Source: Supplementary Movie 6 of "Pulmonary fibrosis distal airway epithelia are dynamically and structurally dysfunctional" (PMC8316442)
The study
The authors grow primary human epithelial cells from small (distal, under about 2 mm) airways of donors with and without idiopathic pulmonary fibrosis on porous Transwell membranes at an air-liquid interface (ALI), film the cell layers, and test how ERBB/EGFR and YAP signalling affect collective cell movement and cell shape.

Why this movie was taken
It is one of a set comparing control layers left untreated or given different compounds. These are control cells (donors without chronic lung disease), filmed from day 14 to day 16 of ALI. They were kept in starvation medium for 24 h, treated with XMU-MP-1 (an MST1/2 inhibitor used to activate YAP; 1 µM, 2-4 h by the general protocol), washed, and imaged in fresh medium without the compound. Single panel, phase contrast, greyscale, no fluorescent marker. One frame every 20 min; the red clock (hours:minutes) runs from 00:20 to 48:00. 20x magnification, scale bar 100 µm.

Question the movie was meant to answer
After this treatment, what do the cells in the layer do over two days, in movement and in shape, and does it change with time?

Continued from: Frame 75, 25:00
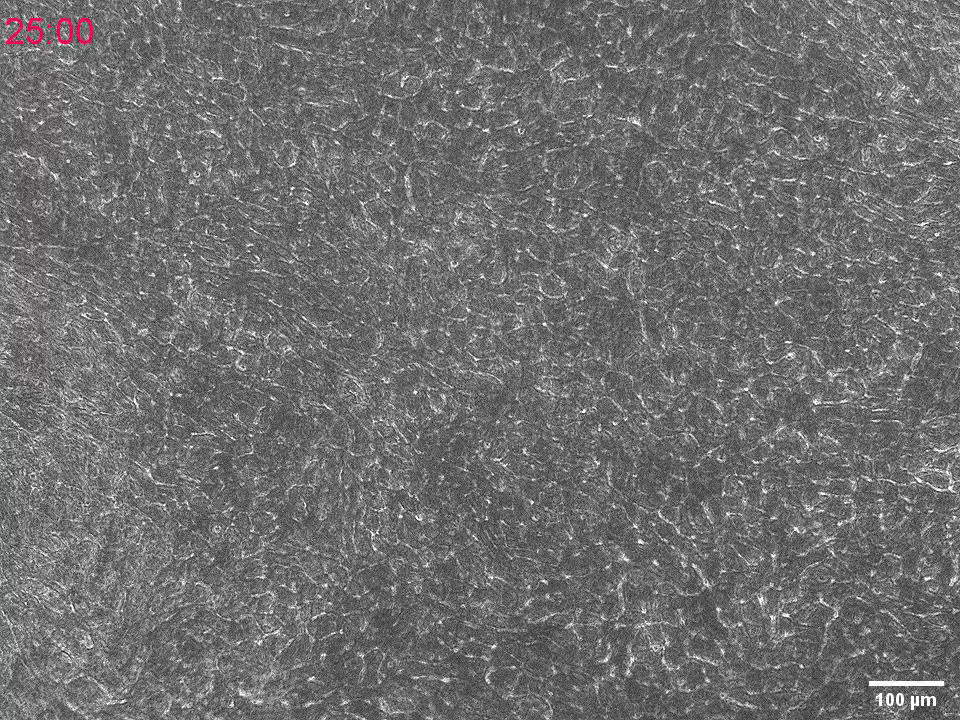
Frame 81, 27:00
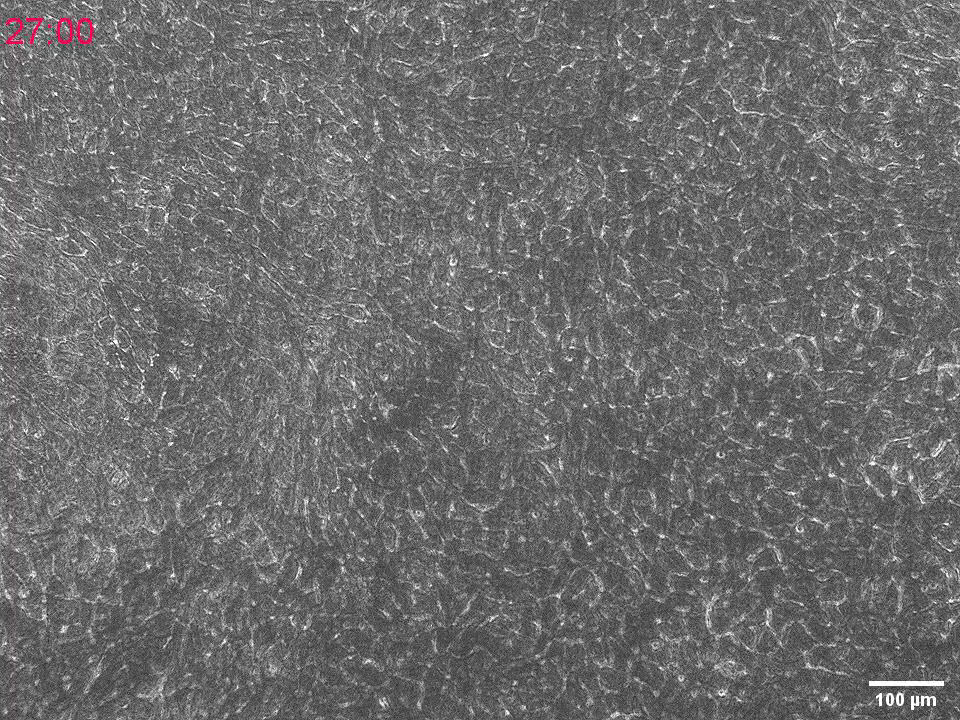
The sheet is still flowing at about 40 µm per hour, and near one end of the outer edge the stream is beginning to part. Most cells in the outer half run along that edge at 40-48 µm per hour, but from about 25:30 those at its slow end turn the opposite way, so the cells between are being pulled apart along the edge. The dividing line moves farther into the field as 27:00 approaches.

A new domain of aligned cells forms around it. Steep, parallel borders gather from about 25:20 and by 26:20-27:00 form a band over 100 µm wide, lying along the direction of stretch. Some were carried in; others probably lengthened or turned as their neighbours pulled in opposite directions through shared junctions. A chain of bright borders beside the band moves only about 30 µm between 26:00 and 27:00, as expected close to the divide.

The dense half keeps shorter borders and some closed outlines, so elongation remains local. Distinct outlines replace fine texture along the adjoining border of the field faster than cells travel. Cells there are spreading by about 10% in area per hour, but focus or layer height probably contributes too.

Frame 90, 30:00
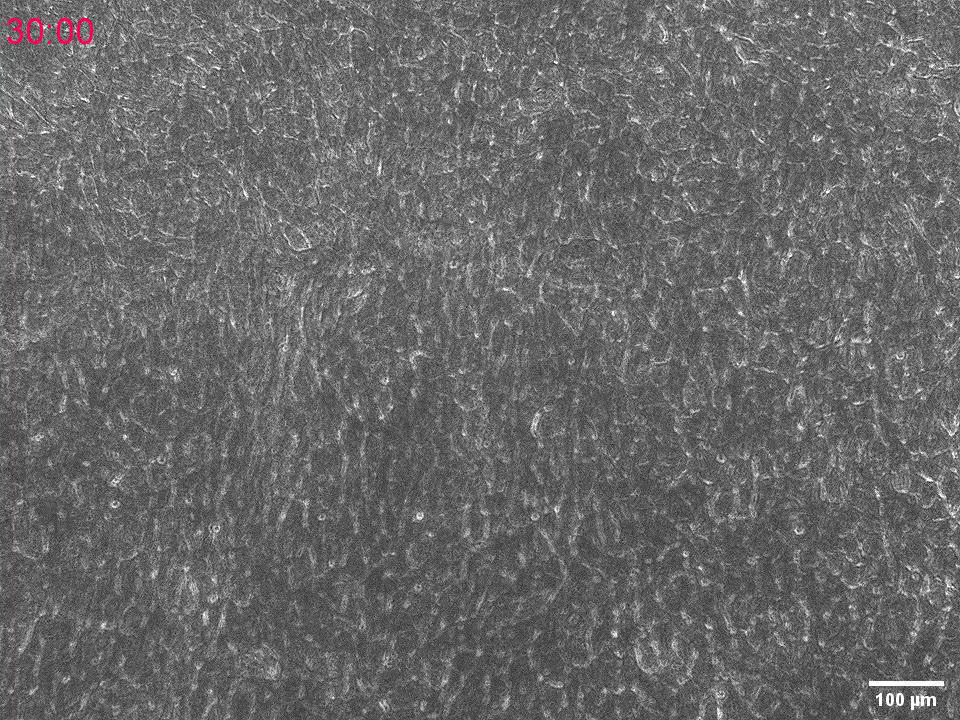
The parting of the stream advances through the outer half, and cells over a much larger area swing into line with it. The dividing line moves along the outer edge at roughly 80-100 µm per hour, so that by 30:00 cells on one side of it run at 30-40 µm per hour one way along the edge and those on the other at 35-40 the opposite way. The steep band and the bright chain hardly advance because they sit near this divide, not because the sheet is weakening; elsewhere cells still make about 40.

Mid-sheet cells, still mixed in orientation at 27:00, adopt the same steep direction from about 28:20, and by 30:00 parallel borders extend across some 400 µm. Cells could not have been carried that far, so many probably reoriented or lengthened in place. Their borders lie close to the axis along which the flow stretches the sheet, so being pulled from both sides through junctions is the simplest cause.

A small whorl at the head of the band moves obliquely at perhaps 20-30 µm per hour. Distinct outlines replace fine texture by the edge, where cells spread, though focus probably contributes. The dense side remains mixed, with shorter borders.

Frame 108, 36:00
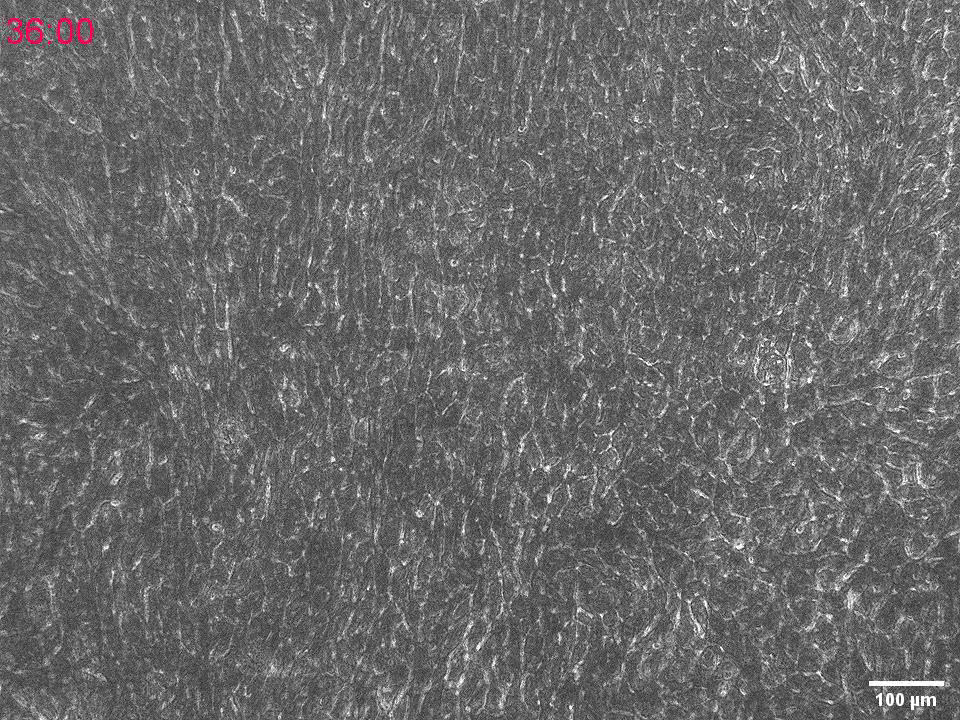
The outer half of the sheet has changed direction. The divide seen at 30:00 reaches the far end of the outer edge by about 33:00, and cells that ran one way along that edge now run the opposite way at 40-50 µm per hour. The dense side keeps flowing away from itself: a granular cluster and a group of steep, bright borders about 300 µm away both advance roughly 200 µm from 32:00 to 36:00, near 50 µm per hour, past fixed rings. The stream therefore turns as it crosses the field.

Steep parallel borders now extend through much of the outer half and middle, and the order is stronger than at 30:00. In the outer half cells travel along these borders, and a small textured clump does so visibly; nearer the dense side cells with steep borders are carried broadside. The borders still lie close to the axis of stretch in both places, so stretch explains their direction better than travel does.

Near the dense side, steep borders give way from about 33:00 to short, crosswise and polygonal outlines. At the outer edge, streaks fan out by 36:00, where cells converge; all flow there has one general direction. Whether YAP sustains this motion remains unknown.

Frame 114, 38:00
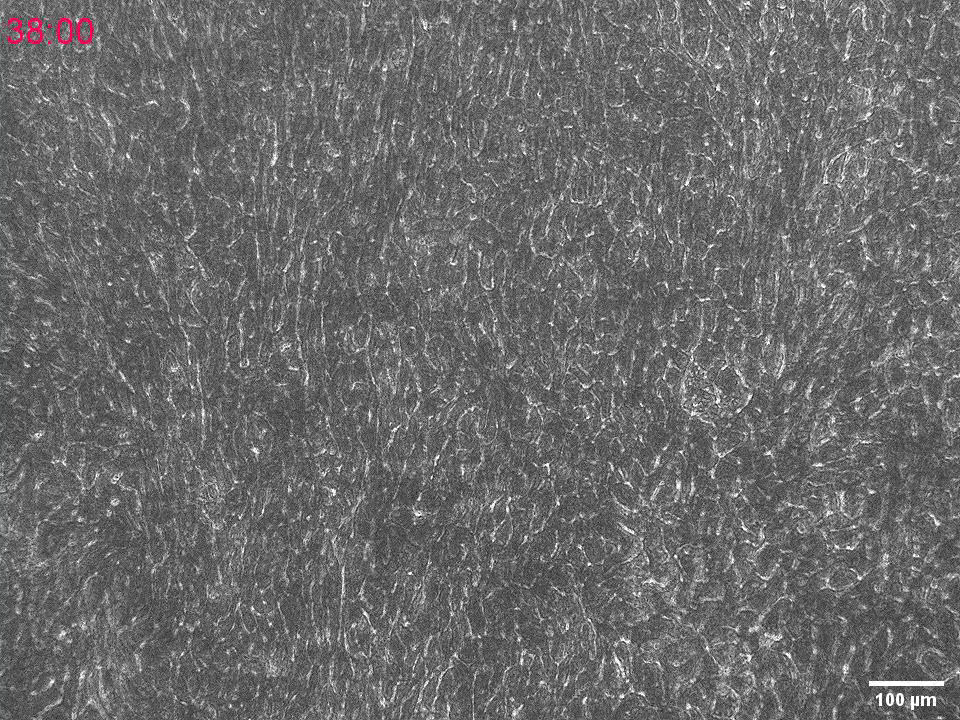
The sheet is now a steadily turning stream. Near the dense side, the granular cluster moves about 80 µm in two hours, roughly 40 µm per hour. A pair of bright parallel borders behind it and a clump farther along cover 110-120 µm, heading the same way, while small rings stay fixed. The following cells are therefore gaining on the cluster, so neighbours must deform or slide past one another within the pack.

In the outer half, a textured clump and a steep border pair travel at about 40-50 µm per hour, mostly along the long borders. This supports the turning I proposed at 36:00, with cells probably lengthening as they pull on one another along the stream.

The cluster changes from a narrow patch into a rounded outline nearly 90 µm wide, perhaps cells spreading or a small dome. Meanwhile, the fan at the outer edge fades and short, curved borders appear nearby. Focus may contribute to both, but the movement shows no sign of jamming.

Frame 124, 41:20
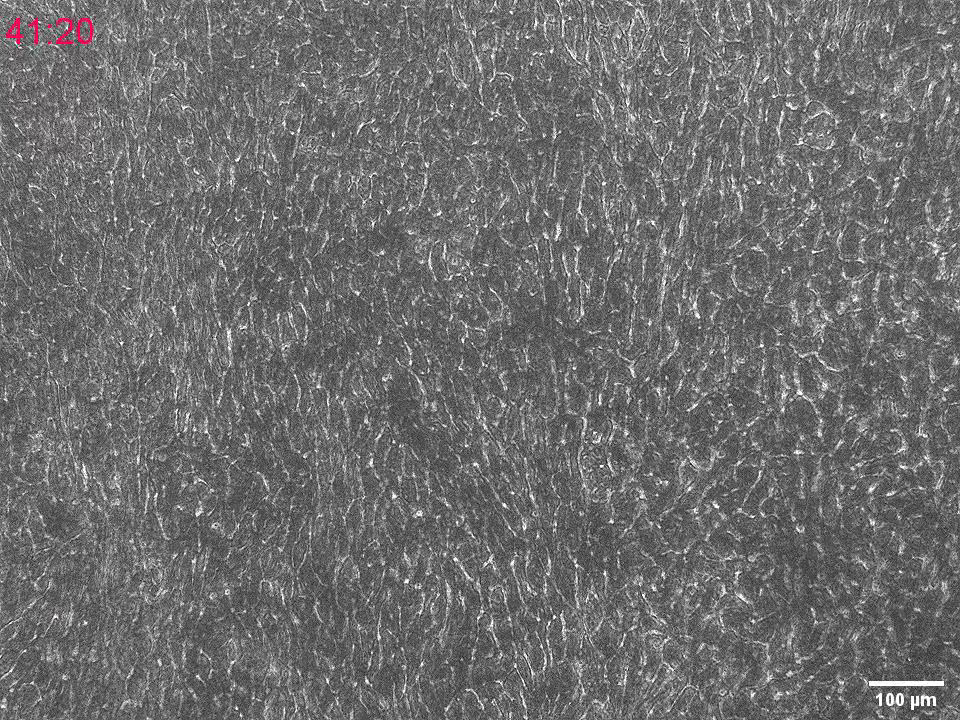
The sheet is still streaming as a connected pack, slightly faster near the dense side. The granular cluster advances about 170 µm, near 50 µm per hour against roughly 40 before. Between 40:20 and 41:20 a small rounded cluster farther back keeps the same direction and a similar pace, while rings beside the moving cells stay fixed.

Cells within the pack change shape as they travel. The cluster's broad, rounded outline narrows by 40:20 and is hard to trace by 41:20, although its granules persist, so lasting spreading or a stable dome now looks unlikely. A polygonal outline behind it opens into a forked border, probably as junctions remodel.

Steep parallel borders now occupy part of the inner half. Some arrived with the flow, but those in the lower middle replace short, mixed borders, so cells there probably realigned. Near the dense side these borders travel broadside, so my stretching-along-the-stream explanation does not hold there; compression along the flow or sideways tension could elongate these cells. Finer texture in the outer half may reflect focus.

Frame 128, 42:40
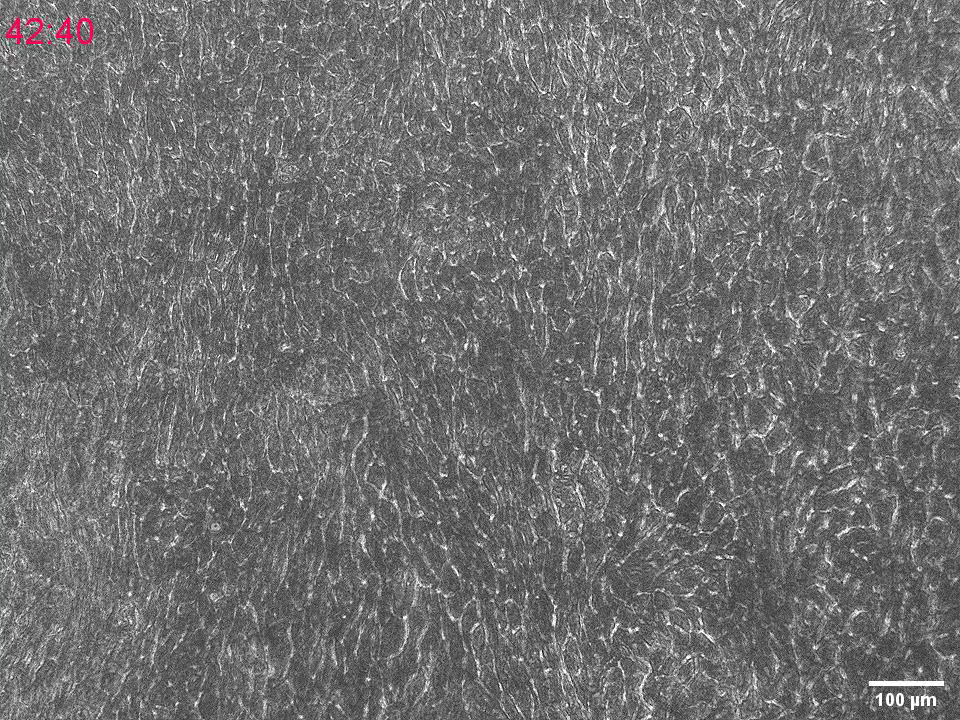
The sheet is still streaming at about 42 hours with no sign of stalling, and its flow carries cells obliquely: away from the dense side and partly along the long borders. On the dense side, a forked border and a rounded cluster farther back move at roughly 50-60 µm per hour, while a small ring in the outer half stays fixed. A granular oval mid-sheet moves at about 40-50, more nearly along the steep borders, so the stream still turns.

Cells reshape as they travel. The fork becomes part of a closed polygonal outline by 41:40-42:00, then partly opens again. From 42:00 to 42:40, mixed borders lower on the dense side rearrange into a fan of curved outlines beside steep streaks. Probably, neighbouring streams pull cells in different directions and junctions remodel where they meet.

Fine texture replaces distinct streaks along the lower outer edge. Cells crowding or lengthening there is possible, but focus could explain it.

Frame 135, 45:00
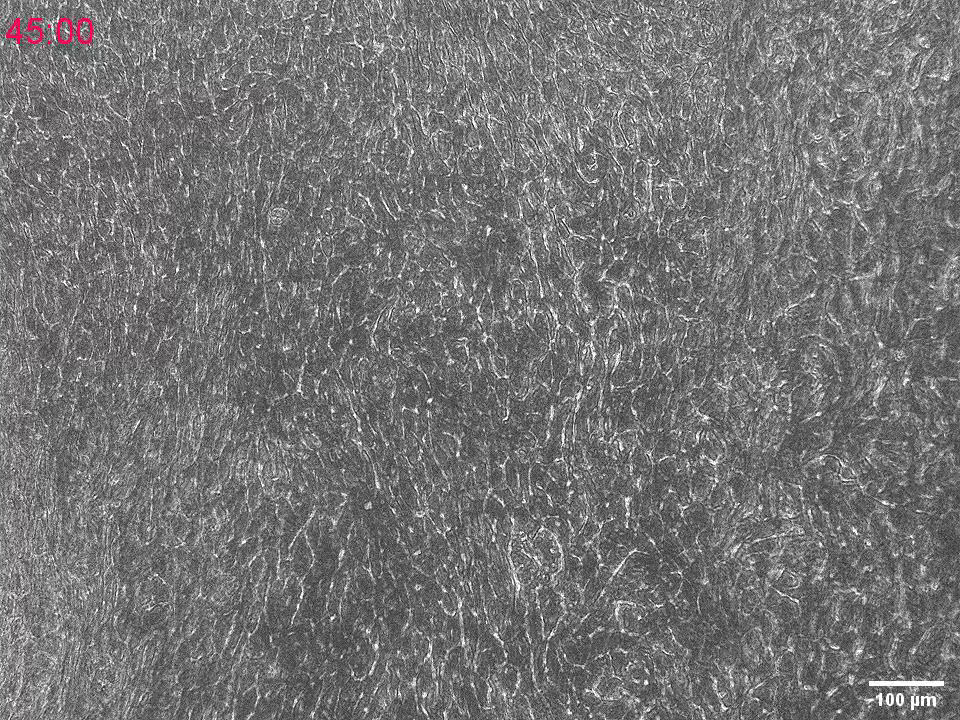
The sheet is still streaming at 45 hours, faster near its dense side than toward the outer edge. The granular oval mid-sheet advances about 120 µm, near 50 µm per hour, mostly along the steep borders. A group of crosswise borders on the dense side probably travels about 140 µm, near 60 µm per hour. A small rounded outline in the outer half moves the same general way at only 25 µm per hour or so after 43:00. This gradient means cells must shear or deform between the streams while staying joined.

The oval keeps its identity, and the wedge where two streak directions meet in the lower middle is carried along with it, so local order can travel with the cells. On the dense side the crosswise borders gather into a fan by 44:20, and curved arcs surround a patch nearby by 45:00, perhaps cells swirling or reorienting under shear. Borders there blur from about 43:40, so focus limits this shape reading, and the lost outlines do not show jamming.

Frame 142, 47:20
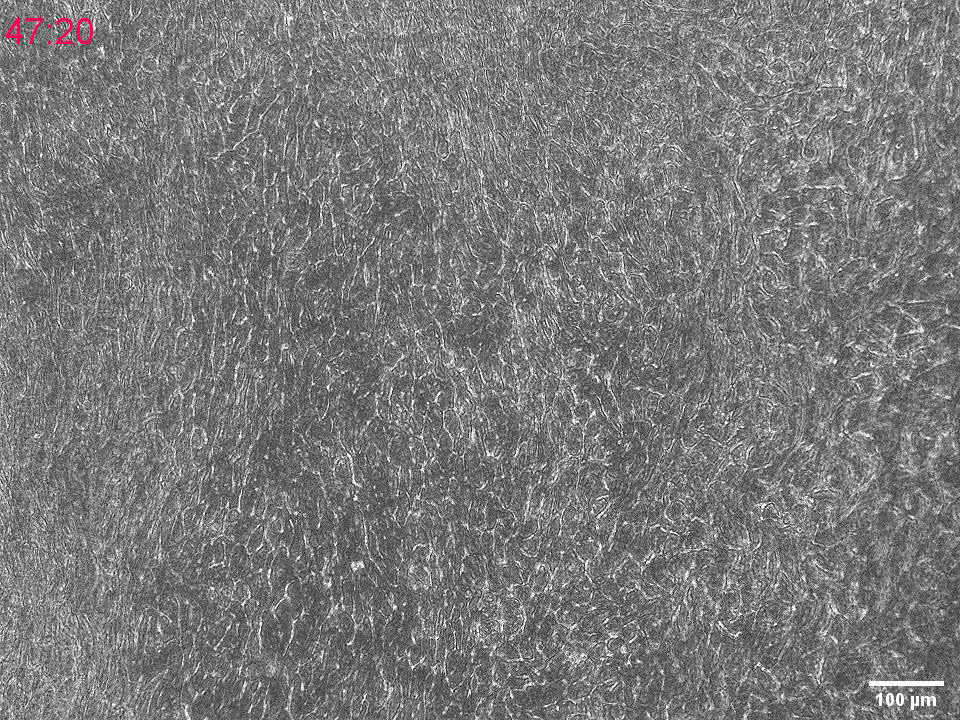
The sheet is still streaming after almost two days, a little more slowly: the average falls from about 41 µm per hour at 45:00 to 37, with no gap and no sign of jamming. On the dense side a bent border keeps its identity and advances about 105 µm, near 45 µm per hour, obliquely away from that side. The granular oval mid-sheet makes roughly 40, and a bright speck and a small rounded outline in the outer half make about 35 and 25. The speed gradient persists, so neighbours must keep shearing.

The stream is turning again. Mid-sheet cells now travel almost straight along the steep borders, and cells near the outer edge have gained a slight motion back toward the dense side.

Steep alignment still covers most of the outer half and middle. On the dense side order is weaker and shorter-lived: a swirl of arcs lasts until about 46:40, then long, curved parallel borders replace it, probably as shear draws cells into line. In the lower middle the wedge of long streaks loosens into more polygonal outlines, although softer focus limits this reading.

The stretched arrangement is therefore lasting in one region and brief in another while motion endures. Without untreated cells in this movie, YAP's contribution cannot be judged.

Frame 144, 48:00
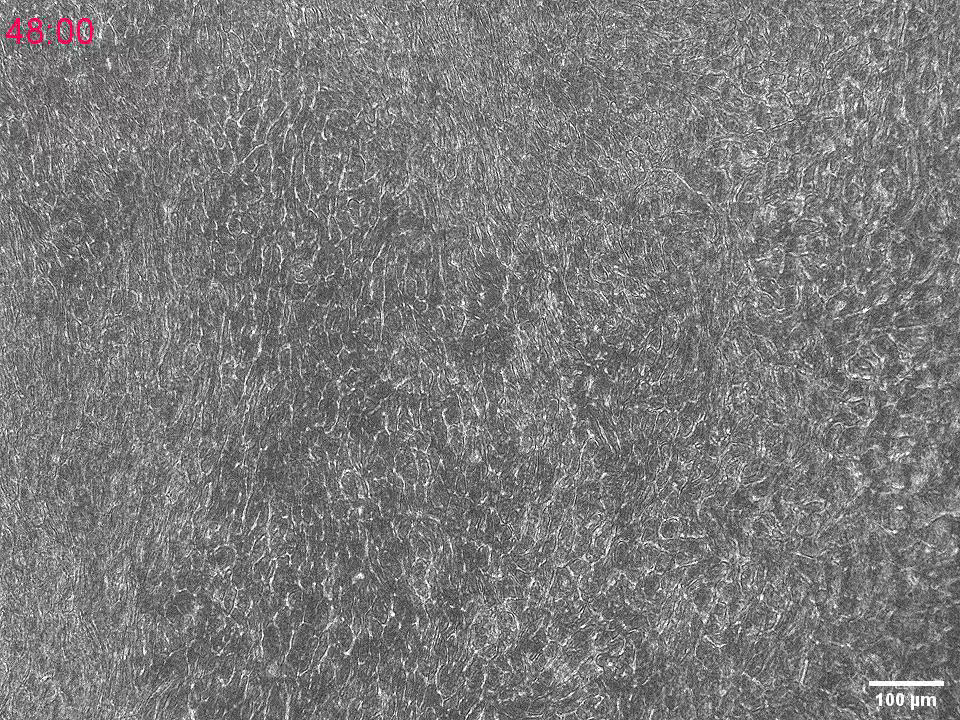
The sheet is still moving when the recording ends, two days after the pulse, at about 36 µm per hour overall, so this movie shows no return to jamming. The pace has eased from about 45 near 35:00, a modest slowing rather than arrest. On the dense side, a group of oblique borders keeps its arrangement and advances nearly 30 µm in 40 min, about 40 µm per hour, while a bright speck in the outer half makes only 20-25. Most cells travel along the steep borders; those near the outer edge also drift back toward the dense side, so the retreat that began before 17:40 has largely ended.

Steep parallel borders still fill much of the outer half and middle, where they have persisted for some 18 h, so many cells there are probably elongated as well as aligned. On the dense side, the long curved borders of 47:20 already fade in places, leaving a narrower streaked band beside short arcs. Cells there probably relax or reorient as junctional pull changes, though soft focus limits this reading.

Collective flow thus outlasts each change of direction. A lasting YAP–TEAD response to the pulse could sustain it, but so could recovery from starvation or motility the layer already had.

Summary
Distal airway epithelial cells move here as a closed sheet, probably crawling on the membrane while junctions transmit pull between neighbours. No gap opens in 48 h, and fixed marks rule out stage drift. The pace rises from about 20 µm per hour in the first hour to 40 by 08:00, stays mostly between 30 and 46, and eases to 36 at the end. Direction keeps changing. Cells first converge and head toward the dense side; from 08:00 the stream parts near the outer edge, and between about 12:00 and 19:00 a reversal sweeps across the sheet from that edge. The flow then bends along the outer edge, parts again from about 25:30, and by 33:00 the outer half runs the opposite way along it. By 48:00 most cells move along that same axis, fastest on the dense side. Where streams part, the area held by cells grows by up to 10-25% per hour, so they probably spread or cells rise from below. Steep parallel borders form from 27:00-30:00 and persist over most of the outer half and middle to the end. YAP, junction proteins and traction are not visible.

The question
The movie answers the movement part clearly: the layer flows collectively throughout, speeds up over the first eight hours, and does not return to jamming. In the paper's companion movie of untreated control layers, cells stay caged, drifting well under 2 µm per hour, so motion is not usual at this age. Shape changes with time too. Border order is patchy before 27:00 and close to the untreated level from 17:00 to 27:00, then about doubles from 31:00. This fits elongated, aligned cells, as in compressed bronchial layers, where unjammed cells elongate and form packs (PMC7542457). Single-cell aspect ratio cannot be measured here. One movie per condition cannot prove that YAP is the cause; several donors, matched handling and a YAP readout are needed.

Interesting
First, the flow reverses and turns over tens of hours, at scales larger than the field. Wandering vortices or sources of flow could pass by, perhaps confined by the insert. The turns are certain, the vortices a guess. Whole-insert imaging with sparsely labelled nuclei would test it.

Second, from 29:00 borders follow the axis along which the flow stretches the sheet, but not consistently the direction of travel: they travel broadside near the dense side around 33:00-39:00. Cells may be lengthened by neighbours pulling apart rather than by crawling. I am fairly confident of the match, less of the cause. Segmented membranes with traction-derived stress, and α-catenin knockdown, would test it.

Third, motion precedes strong alignment by about a day, and the companion movie of amphiregulin-treated layers shows a similar delay. Elongation may need sustained flow, or slow gene expression downstream of YAP and EGFR. Confidence is low with one movie each. Blocking EGFR or transcription at 24 h, with a YAP or ERK reporter, would separate these.

